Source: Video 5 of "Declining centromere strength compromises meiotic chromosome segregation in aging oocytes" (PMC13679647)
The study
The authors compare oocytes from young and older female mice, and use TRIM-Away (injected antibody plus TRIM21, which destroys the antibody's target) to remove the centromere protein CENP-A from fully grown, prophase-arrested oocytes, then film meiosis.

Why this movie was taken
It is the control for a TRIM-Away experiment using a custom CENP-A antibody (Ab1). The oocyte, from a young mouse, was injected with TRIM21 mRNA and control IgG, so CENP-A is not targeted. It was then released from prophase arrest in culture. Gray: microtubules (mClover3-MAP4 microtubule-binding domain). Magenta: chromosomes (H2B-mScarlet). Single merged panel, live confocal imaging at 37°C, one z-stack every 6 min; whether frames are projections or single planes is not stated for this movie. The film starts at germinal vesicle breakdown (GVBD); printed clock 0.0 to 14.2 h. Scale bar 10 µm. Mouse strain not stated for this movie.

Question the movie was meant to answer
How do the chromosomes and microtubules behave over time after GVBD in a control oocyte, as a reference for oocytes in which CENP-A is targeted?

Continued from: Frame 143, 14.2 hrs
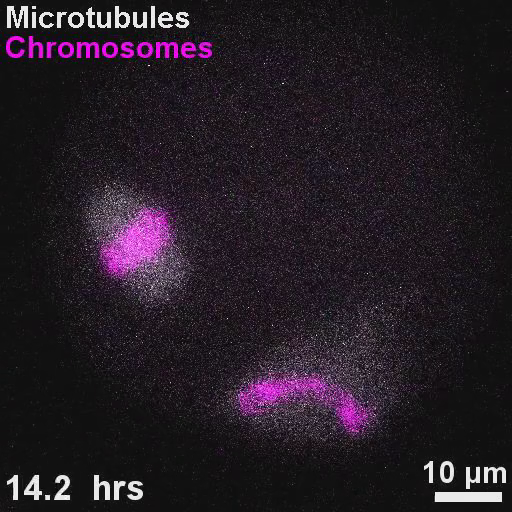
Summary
The mouse oocyte builds an acentriolar spindle around its bivalents, moves it toward the cortex and segregates homologs while sisters normally stay paired for meiosis II. Here microtubule patches appeared near the GVBD cloud at 0.3–0.4 h, chromatin condensed at about 0.6–0.8 h, and a microtubule ball spread the bivalents by 1.7 h. A broad-ended bipolar spindle formed by about 3.5 h. Alignment then repeatedly tightened and loosened, probably as unstable kinetochore attachments were corrected. The spindle moved clearly off-centre from about 6.6 h, strays were recovered by 7.5 h, and homologs separated at 7.6–7.7 h, reaching about 22–23 µm apart at 7.8 h. No chromosome visibly lagged.

From 7.7 h the cortex bulged around the leading homolog set, by about 8–10 µm at 7.9–8.2 h, the beginning of the first polar body. The spindle bent and swung inside the bulge, its link beside the inner set broke from 8.7 h, and the bulge turned out of profile or flattened by about 8.9 h. By about 9.0–9.3 h, each set had microtubules of its own without visible decondensation. The inner set, presumably the egg's, formed a bipolar spindle and plate by 13.1 h, which held to 14.2 h. The leading set scattered, then became a bent band as its microtubules dissolved into a diffuse, confined MAP4 patch.

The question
The movie answers this largely. For chromosomes and microtubules it gives a clear reference: spindle bipolarization by 3.5 h, unsettled but recoverable alignment (3.5–7.5 h), synchronous anaphase I with a cortical bulge (7.6–8.2 h) and a stable metaphase II-like plate on one spindle (13.1–14.2 h). IgG and TRIM21 therefore did not prevent these steps.

Polar body extrusion is probable rather than proven. The leading set entered the bulge, the spindle broke beside the inner set, and the late diffuse MAP4 signal around the leading set did not spread into the egg's cytoplasm. Two other control oocytes of the study follow the same pattern, again with both sets inside the round outline in projection. No membrane is labelled, however, so failed cytokinesis is not excluded. One oocyte, without kinetochore labelling or chromosome counts, cannot establish normal variation, correct segregation or CENP-A retention.

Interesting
1. Anaphase began with the leading pole still short of the cortex. Relative to the oocyte body, the spindle then moved about twice as fast as before (roughly 0.65 against 0.3 µm/min) as the cortex bulged. In other mouse oocytes a second, post-anaphase push is normal and shapes a small polar body (PMC6168559, PMC7341875), so this is probably not a defect. The timing is clear; the speed is approximate because the spindle also turned. Actin and membrane labels, with timed CDK1 inhibition, would test whether the push can make up for late migration.

2. The two homolog sets built very different microtubule arrays (9.3–14.2 h), and the presumed polar body's array later dissolved while its MAP4 signal stayed confined. Polar body cytoplasm may support spindles poorly, or the polar body may be degenerating. The difference is clear, its cause unknown. A membrane label, or photobleaching to test cytoplasmic continuity, would first confirm that the compartments are separate.

3. Bivalents aligned tightly at 6.1 h, and all but one at 3.5 h, without anaphase, then separated one step after the 7.5 h band. The checkpoint may need stable attachments rather than alignment alone. I am moderately sure of the loosening, since spindle tilt could mimic some of it. Three-dimensional kinetochore tracking with Mad2 and securin reporters, plus Mps1 inhibition, would test this.

